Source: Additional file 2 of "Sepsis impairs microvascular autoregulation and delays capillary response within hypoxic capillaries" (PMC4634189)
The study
The authors induce sepsis in anaesthetised, ventilated, saline-resuscitated male Sprague-Dawley rats by cecal ligation and perforation, compare them with sham rats, and measure capillary blood flow and oxygen supply in a hindlimb muscle (extensor digitorum longus), imaged 4-6 h after the injury.

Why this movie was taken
It illustrates how capillary red blood cell (RBC) hemodynamics are measured; the text cites it as the clip matching a labelled image of the septic microcirculation. It is greyscale, with no fluorescent marker; the system records optical density at 420 and 430 nm, and RBCs look dark. The opening is a plain view; later, a yellow box marks an area of the field, and three graphs on the left show velocity (V, µm/s), lineal density (LD, RBC/mm) and supply rate (V × LD, RBC/s; red). Scale bar 50 µm. Frame interval and playback speed are not given.

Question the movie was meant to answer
How do RBCs move through the individual capillaries in this field, and how do velocity, lineal density and supply rate behave over time where they are measured?

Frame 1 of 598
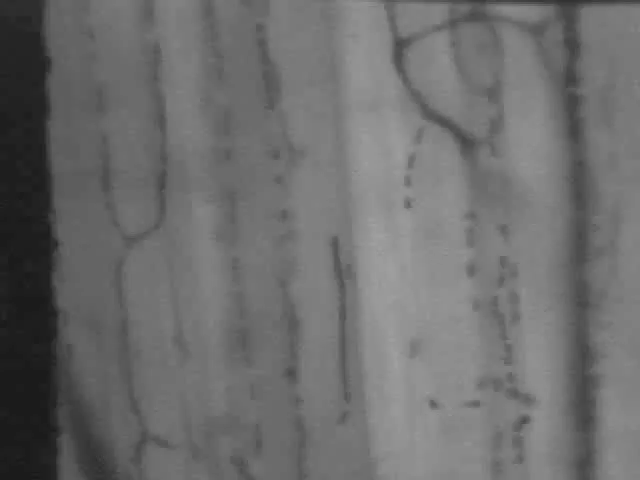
Capillaries in the rat extensor digitorum longus run alongside the long muscle fibres, joined by short cross-branches, and deliver oxygen from haemoglobin to mitochondria in the fibres. Haemoglobin absorbs strongly at these blue-violet wavelengths, so red cells appear dark, while plasma and capillary wall are nearly invisible; a capillary without red cells would therefore go unseen. Each capillary is about as narrow as a red cell, so cells normally deform and pass in single file. Their speed multiplied by their number per length gives the supply rate the study measures. In sepsis, adhering leukocytes, microthrombi, stiffened red cells or faulty arteriolar control can all probably slow or stop individual capillaries, leaving neighbours to compensate.

Red cell content already differs between capillaries. In some, separate cells sit in a row with plasma gaps, as below the branching vessels; elsewhere, a long unbroken column fills a segment in mid-muscle, and the looped capillaries near the muscle edge look continuously dark. Such columns could be packed, stalled cells or fast cells blurred during exposure, and one frame cannot separate these. The wide vessel along the fibres is probably an arteriole or venule; its flow direction is not yet known.

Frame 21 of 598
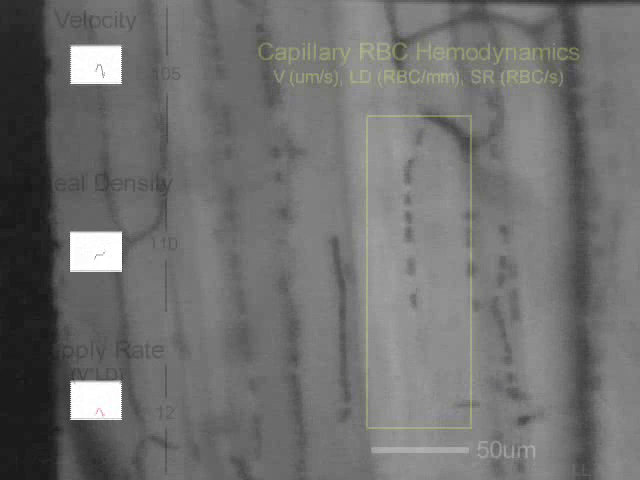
The measured capillary is perfused, but its flow is uneven even over these few moments. Red cells enter near the branching vessels and travel along the fibre as a single-file train, whose leading cell advances nearly 50 µm while more cells fill in behind it. They move slowly at first, speed up in mid-interval, then slow again. An isolated cell ahead, beyond a long plasma gap, turns into the cross-branch toward the neighbouring capillary. The velocity trace likewise rises and falls, supply rate follows it, and lineal density rises slightly, so speed seems to drive delivery here. Small pressure differences across the network, or cells jostling at junctions, probably cause the fluctuation.

The long mid-muscle column keeps its ends fixed, favouring packed, stalled cells over fast, blurred ones. Several separate cells in the neighbouring capillary also hold position. Stopped and flowing capillaries therefore lie within tens of micrometres; microthrombi, stiff cells or equalised pressures could each explain the stops.

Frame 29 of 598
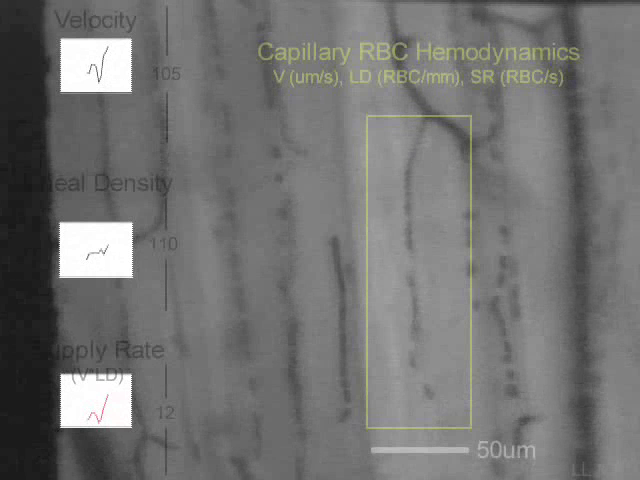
The measured capillary now delivers red cells faster than at any earlier point. The single-file train continues the same way along the fibre: its leading cell covers nearly another 50 µm at a fairly steady pace, about four times faster than just before, while cells close up behind it. Velocity climbs steeply. Lineal density dips briefly, then rises, so supply rate gains from both, mostly from speed. The nearly continuous line upstream may partly be motion blur.

Upstream, a plasma gap has just run along the feeding vessel past this inlet. The feeding vessel closes into an unbroken dark column behind it, while the connecting branch above clears of red cells, starting at their junction, as the gap enters it. Blood thus runs from the feeding vessel past the measured inlet and on into the connecting branch. Only cells are missing there, not flow, so rerouting need not explain the surge; a larger pressure difference along the measured path probably does.

The long mid-muscle column and the neighbouring capillary's cells still hold position despite this surge, which favours a local obstruction or equalised pressures over a general fall in flow.

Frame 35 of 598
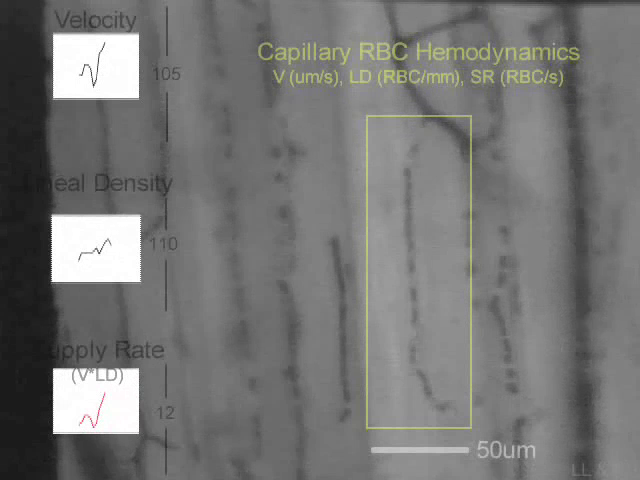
Red cells keep speeding through the measured capillary, but the supply entering it is now interrupted. The front cells round the bend at a fairly steady pace, advancing roughly 25 µm, and go on along the cross-branch toward the neighbouring capillary, so this branch serves as an outflow path. Behind them, red cells thin out at the inlet, leaving a mostly plasma-filled stretch that moves downstream. Lineal density rises, then turns down at the end, while velocity and supply rate still climb, so speed is outweighing the loss of cells.

The feeding vessel stays dark past this inlet, so the gap probably reflects uneven sharing of red cells at the junction. Meanwhile the connecting branch above refills from the feeding vessel outward, as its own plasma gap moves along it toward the wide vessel at about the pace of the cells in the measured capillary. That branch was therefore flowing all along, not closed or bypassed.

The mid-muscle column and the neighbouring capillary's cells remain still, further evidence of locally stopped flow.

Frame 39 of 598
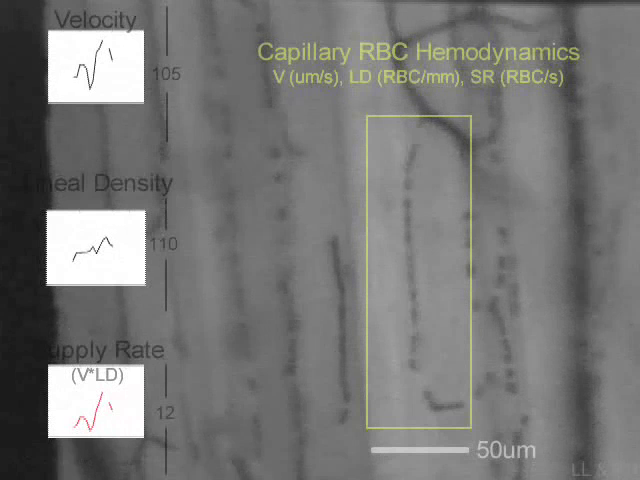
The measured capillary keeps delivering red cells, but its surge has ended. After a break, the velocity trace resumes below its peak and falling, and supply rate follows; lineal density only eases down. Speed therefore still sets delivery. The break probably marks a moment when cell movement could not be tracked, not stopped flow, because cells keep rounding the bend.

A group of cells leaves the bend for the cross-branch, opening a plasma gap ahead of the next train, while new cells refill the upper capillary near the inlet. The earlier supply interruption was thus brief, probably reflecting uneven sharing of cells at the junction. Cells also appear where the cross-branch nears the neighbouring capillary, supporting outflow toward it, yet most of that capillary's cells remain still.

The connecting branch above fills farther with cells as its plasma gap nears the wide vessel, so the feeding vessel goes on supplying both routes. The mid-muscle column does not move, so its stoppage persists through both the surge and the slowing.

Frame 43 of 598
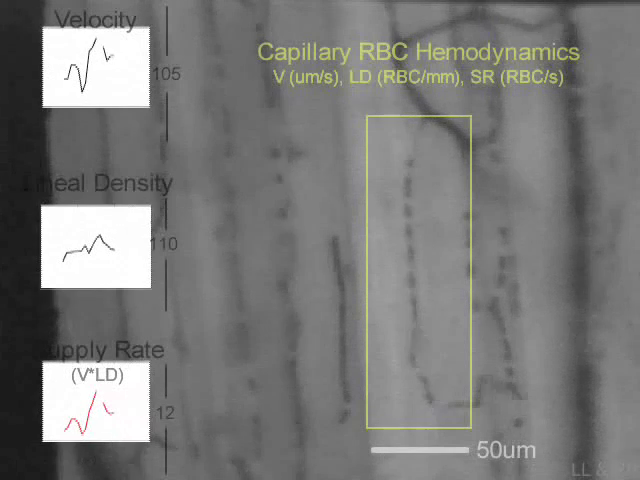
The measured capillary has slowed and is settling at a lower, steadier delivery. Velocity falls to a trough and then turns up slightly. Lineal density keeps easing down, so supply rate drops and flattens: fewer cells now offset the small gain in speed. This fits the train itself, whose cells are more separated near the inlet than before, while its front advances only about 20 µm to the bend. Probably the inlet junction is passing more plasma with each cell.

Ahead of it, the earlier group crosses the cross-branch and turns sharply toward the neighbouring capillary, clear evidence that this is the outflow path. Cells shift just beyond this junction, but those higher in the neighbour stay put, so only its part downstream of the junction is carrying flow.

The connecting branch's plasma gap has now reached the wide vessel, and cells fill the branch to its edge, so that branch drains there. Streaks in the wide vessel move along the fibres toward the branching-vessel end, opposite to the measured capillary. A vessel that collects from side branches in this way is very probably a venule. The mid-muscle column remains stopped.

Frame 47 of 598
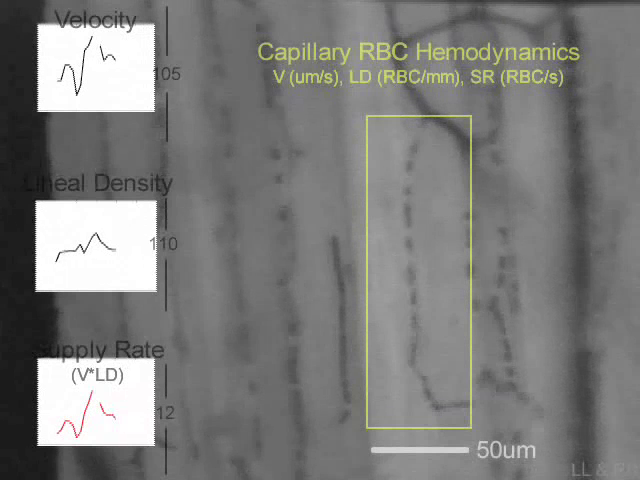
The measured capillary has settled into modest, nearly steady delivery after its surge. Velocity makes only a small rise and then eases back, while lineal density stops falling and flattens. Supply rate holds level and dips slightly at the end, so with cell spacing roughly constant, speed is again setting delivery.

The red cells match this. The earlier group leaves the cross-branch for the neighbouring capillary, briefly leaving mostly plasma there, and the next train rounds the bend and fills the branch at a fairly even pace, its front advancing about 20 µm, much as in the previous interval. New cells enter from the feeding vessel, still with gaps, so the inlet junction probably continues to share cells unevenly.

Beyond the cross-branch, cells reach slightly farther toward the wide vessel, which would fit drainage into it but does not prove it. The neighbour's upper cells and the mid-muscle column still do not move. On the column's far side, a capillary that had been flowing toward the branching-vessel end slows almost to a halt, so flow can also falter suddenly in a perfused path.

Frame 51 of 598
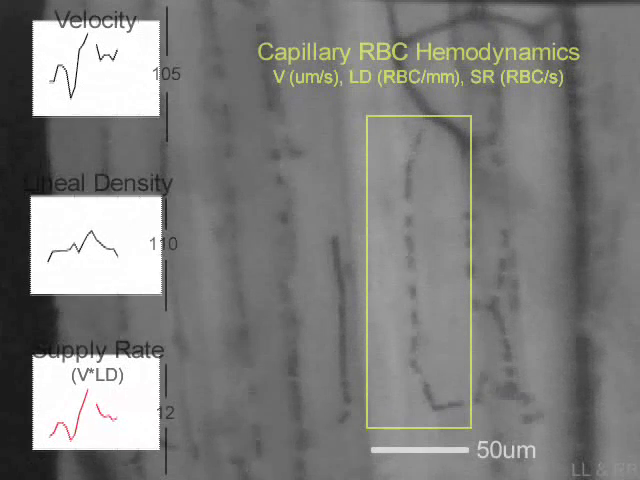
The measured capillary now holds delivery nearly level by trading cell density for speed. Velocity turns up from its trough while lineal density falls after its brief plateau, so supply rate barely changes. Speed alone is therefore no longer setting delivery. Probably the inlet junction is admitting more plasma per cell, and fewer cells may also offer less resistance, but so small a change could be sampling noise.

The single-file train keeps rounding the bend. Its leading cells cross into the neighbouring capillary, leaving a plasma gap in the cross-branch before the next group, while a short, nearly continuous line of cells enters from the feeding vessel. Supply thus still arrives in clusters. Cells beyond the outflow junction spread farther toward the wide vessel.

Cells higher in the neighbour's middle stretch appear to shift near a short side branch, so flow there may be sluggish rather than fully stopped. The row beside the measured capillary and the mid-muscle column remain still.

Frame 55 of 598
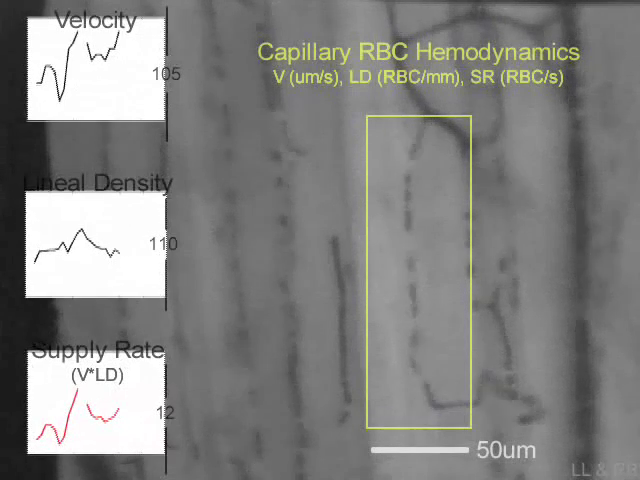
The measured capillary is raising its delivery again, mainly through speed. Velocity steps up, pauses, then climbs steeply, while lineal density recovers slightly before easing; supply rate therefore turns upward. The density dip was brief, which fits clustered cell entry rather than lasting dilution. A short train moves nearly 20 µm down from the inlet, a plasma gap ahead of it, and new cells follow from the feeding vessel. Downstream, cells close the earlier gap and form a nearly continuous line through the cross-branch into the neighbouring capillary.

In that neighbour, flow has restarted. Cells that had kept their places since the opening travel down its middle stretch, clearing its upper end, and a continuous line now runs from its short side branch toward the outflow. Its stop was therefore real but temporary, which favours balanced pressures or a plug that gave way over a permanent block. Cells held just below the feeding vessel, where the curved branch leaves it, also move down into the neighbour's upper stretch, so this feeding vessel supplies both capillaries.

The mid-muscle column and the row beside the measured capillary still do not move.

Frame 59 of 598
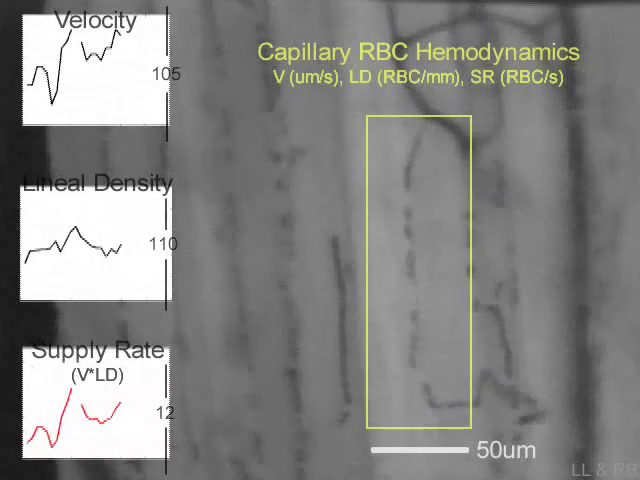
The measured capillary delivers still more red cells, but the gain now comes from cell density rather than speed. Velocity reaches a crest and dips slightly, while lineal density turns up after its jagged low, so supply rate keeps rising. A nearly continuous line of cells enters from the feeding vessel where the inlet held only a few, and probably explains the density rise. Ahead of it, the earlier train and the plasma gap in front of it travel about 20 µm along the fibre at a fairly steady pace, slightly farther than in the last interval. Supply thus still comes in clusters set at the inlet, and cells stay joined in a line through the bend and outflow path.

In the neighbour, the upper cells shift down toward its side-branch junction while the line below persists, so the restarted flow continues toward the shared outflow. The mid-muscle column and the row beside the measured capillary remain still, so the renewed rise in delivery has not reached them.

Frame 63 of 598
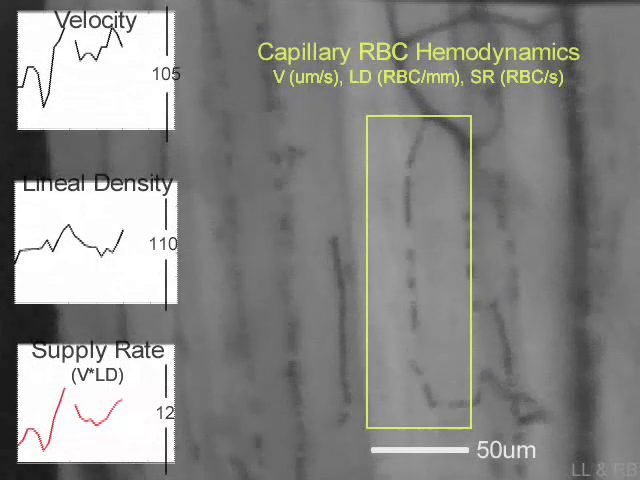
The measured capillary now keeps its delivery rising, though more gently, because denser cell traffic makes up for falling speed. Velocity drops from its crest while lineal density climbs steeply, so supply rate gains a little and starts to level. The line of cells that entered from the feeding vessel has moved fully into the capillary, its front advancing nearly 20 µm, and more cells follow behind it, which explains the density rise. Extra cells probably raise resistance and slow the train, the reverse of the earlier trade, though a small fall in driving pressure would look the same. Ahead, the earlier group enters the bend, and cells in the cross-branch separate.

In the neighbouring capillary, separate cells now reach from its upper stretch down to the side-branch junction, where a gap lay before, further evidence of slow flow toward the shared outflow. The mid-muscle column and the row beside the measured capillary still hold position.

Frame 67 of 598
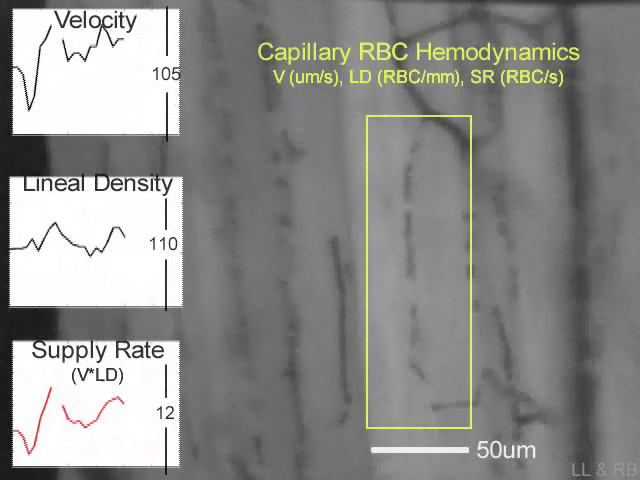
The measured capillary's latest gain in delivery has peaked and is beginning to reverse as cell density falls. Velocity recovers part of its recent drop and then flattens, while lineal density plateaus and turns down; supply rate crests and dips slightly. The rise in density was therefore another passing cluster, and the slight rebound in speed cannot fully offset its loss. The partial recovery is consistent with a lighter cell load reducing resistance, but velocity does not follow density closely enough to show this.

The dense train moves about 20 µm along the fibre toward the bend. Behind it, fewer cells occupy the inlet beside the feeding vessel, probably because the junction is again passing more plasma. Ahead, the earlier group rounds the bend into the cross-branch, leaving a plasma gap before the next train.

Beyond the outflow junction, cells now reach the wide vessel's edge through a short branch that held only plasma near it before. The measured path thus drains there as well as down the neighbour's lower segment. The neighbour's upper cells pause, so its restarted flow is intermittent. The mid-muscle column and adjacent row remain still.

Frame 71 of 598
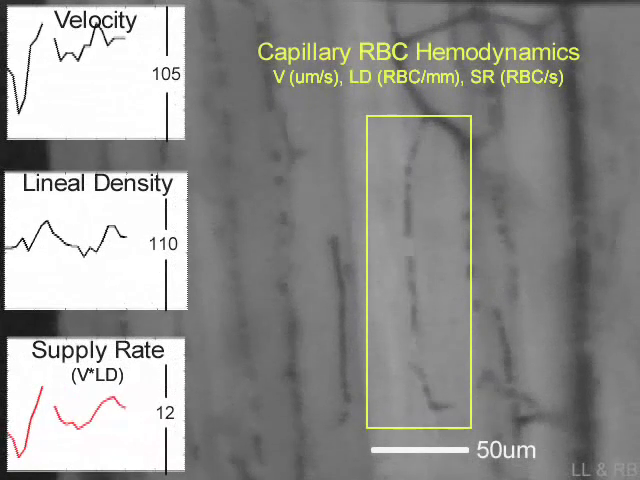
The measured capillary gives up part of its latest gain and settles toward level delivery, because cell density falls while speed holds. Velocity stays flat after its partial rebound; lineal density drops a little more and then flattens, and supply rate slips with it. Density therefore accounts for this decline. Speed does not rise as the cell load lightens, which weakens the earlier idea that cell number sets resistance here; driving pressure probably matters more.

The trains and the plasma gaps between them travel together by about 20 µm at a fairly even pace, so the spacing created at the inlet is largely preserved along the fibre. The leading group rounds the bend into the cross-branch, whose previous cells have left for the neighbouring capillary, leaving plasma between. A thin, faint line of cells continues from the feeding vessel, so supply is sparser but not interrupted.

The mid-muscle column and the adjacent row remain still; the neighbour's line toward the outflow persists.

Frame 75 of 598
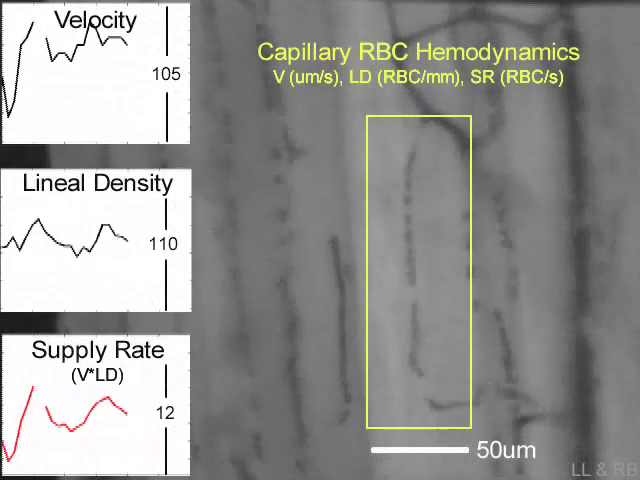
The measured capillary's delivery keeps falling, now because red cells both slow and become sparser. Velocity holds briefly and then drops a little, while lineal density eases further, so supply rate declines more clearly than either. Speed and density fall together here, so lighter cell loading is still not speeding flow; a small fall in driving pressure is a likelier cause, though the velocity step is within its usual variation.

The faint line of cells joining the feeding vessel to the capillary breaks, leaving plasma at the inlet, so supply there is now briefly interrupted rather than just sparse. The trains and the gap between them move on by about 20-25 µm at a fairly even pace. The leading group clears the bend and stretches along the cross-branch to the neighbouring capillary, with plasma behind it, so outflow remains open.

The mid-muscle column and adjacent row stay still, and the neighbour's lower line persists.

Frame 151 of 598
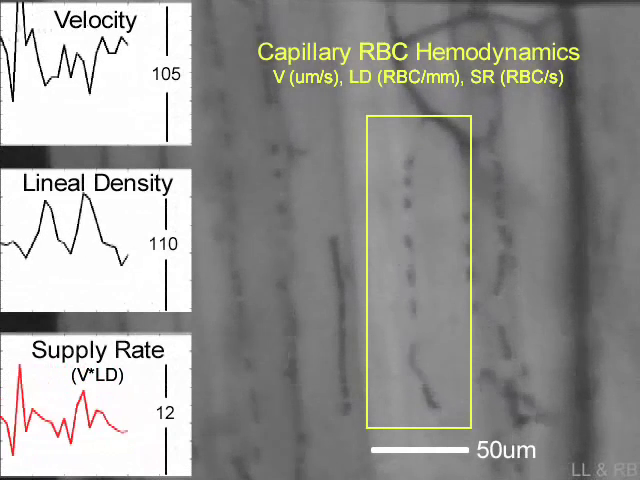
The measured capillary goes from steady delivery to strongly clustered delivery, ending sparse. At first its cells form an almost evenly spaced file, and velocity and lineal density hold nearly level. Velocity then plunges, and the red cells really do slow to less than half their pace for a few frames before returning to about their former speed. The off-scale rebound that follows on the trace has no match in cell movement, so it is probably a tracking error, and its supply-rate spike should be discounted.

Two dense clusters follow, with plasma gaps between trains. Velocity is lowest near each density peak and recovers as density falls, revising my earlier doubt: cell load probably does affect resistance here, though changing driving pressure remains possible. Supply rate rises clearly only with the second cluster, then settles lower as separate cells replace it.

In the neighbour, flow continues, slows and then stops again, leaving its upper stretch full of waiting cells. In its segment beyond the outflow junction, cells that had been leaving stall and then creep back toward the junction. Pressures at this outflow must therefore be nearly balanced; intermittent stopping and reversal are also reported in this muscle in another rat sepsis model [PMC9012880]. The body of the mid-muscle column and the adjacent row stay in place.

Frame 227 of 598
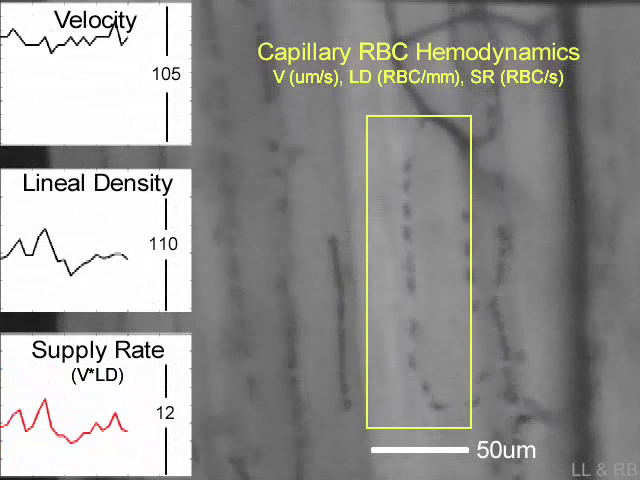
The measured capillary settles into its steadiest flow so far, with cell density rather than speed mostly setting delivery. Velocity recovers from the clustered phase and holds within a narrow band above the 105 mark until a late brief spike and dip. Lineal density rises in small steps to a modest peak, falls, then climbs back to a plateau. Supply rate follows that rise, fall and partial recovery; the velocity spike adds one short bump at the end. Moderate density changes barely alter speed, so any resistance effect of cell load probably matters only with dense clusters. The single file stays fairly evenly spaced and keeps rounding the bend, probably because the inlet junction is sharing cells more regularly.

The neighbour stays stopped for about the first half of the interval and then flows again, so its upper stretch loses cells below the feeding junction and the crowd at the outflow thins to a line toward the wide vessel. In the segment beyond the outflow junction, cells still move back toward the junction, with a pause, so the wide vessel is now draining that side too. The mid-muscle column and adjacent row remain in place despite this steady flow beside them.

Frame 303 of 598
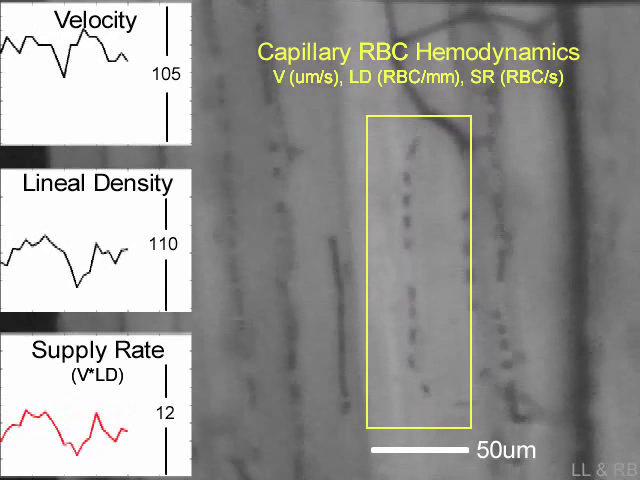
The measured capillary loses its even flow and returns to uneven delivery, with red cell density again the main driver. Velocity first holds in its narrow band while lineal density climbs in steps, raising supply rate to a plateau. Velocity then dips sharply to about the 105 mark and recovers; density bottoms just afterward, and supply rate with it. The slowing thus precedes the density trough and cannot be blamed on extra cells; a brief pressure change is likelier. Velocity crests while density is still low and falls as it recovers, which is compatible with a cell-load effect but does not prove one. Density then steadies below its earlier peak, while the train reopens a plasma gap and the cross-branch, recently full, is left mostly plasma.

The neighbour now has its longest run of flow, moving through almost the whole interval and slowing only at the end. Cells and plasma gaps enter its upper stretch close to where the curved branch leaves the feeding vessel, travel down, and gather at the outflow. Cells beyond the outflow junction keep returning toward it until their supply thins. The mid-muscle column and adjacent row remain fixed.

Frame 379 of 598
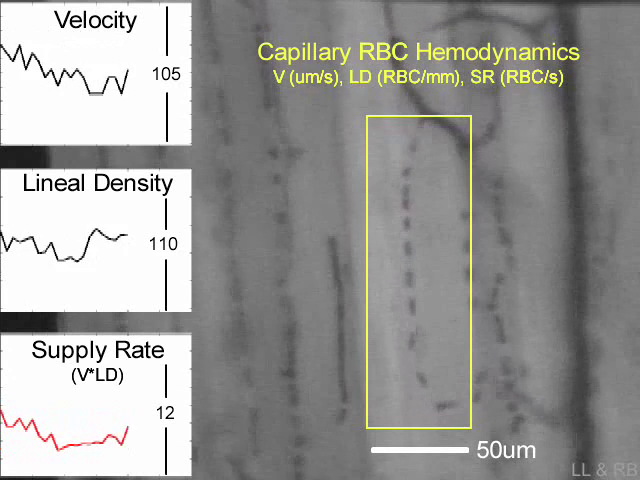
The measured capillary slides into slower flow, and its red cell delivery drops to a low level before a small late recovery. At first velocity holds above the 105 mark while lineal density steps up, giving a brief bump in supply rate. Velocity then falls in steps to about 105 as density also declines, so both cut delivery. Extra cells cannot explain that slowing; a smaller pressure difference along this path is likelier. Later, density rises while velocity sinks below 105, and supply rate stays nearly flat until velocity partly rebounds. That trade fits a cell-load effect but does not prove one.

The neighbour stops again apart from one short jump, and cells crowd its outflow junction, some having crept back from the segment beyond. This congestion probably adds downstream resistance, though it may instead result from slower drainage. The connecting branch above ends with another passing plasma gap.

Late on, the capillary beyond the mid-muscle column slows abruptly to a near halt. At the same time the small group of cells at the column's lower tip, until now almost still, starts to drift away from it by several micrometres. The column's body does not move, but fluid at that end evidently does, so a shared pressure change on that side is probable. The adjacent row remains fixed.

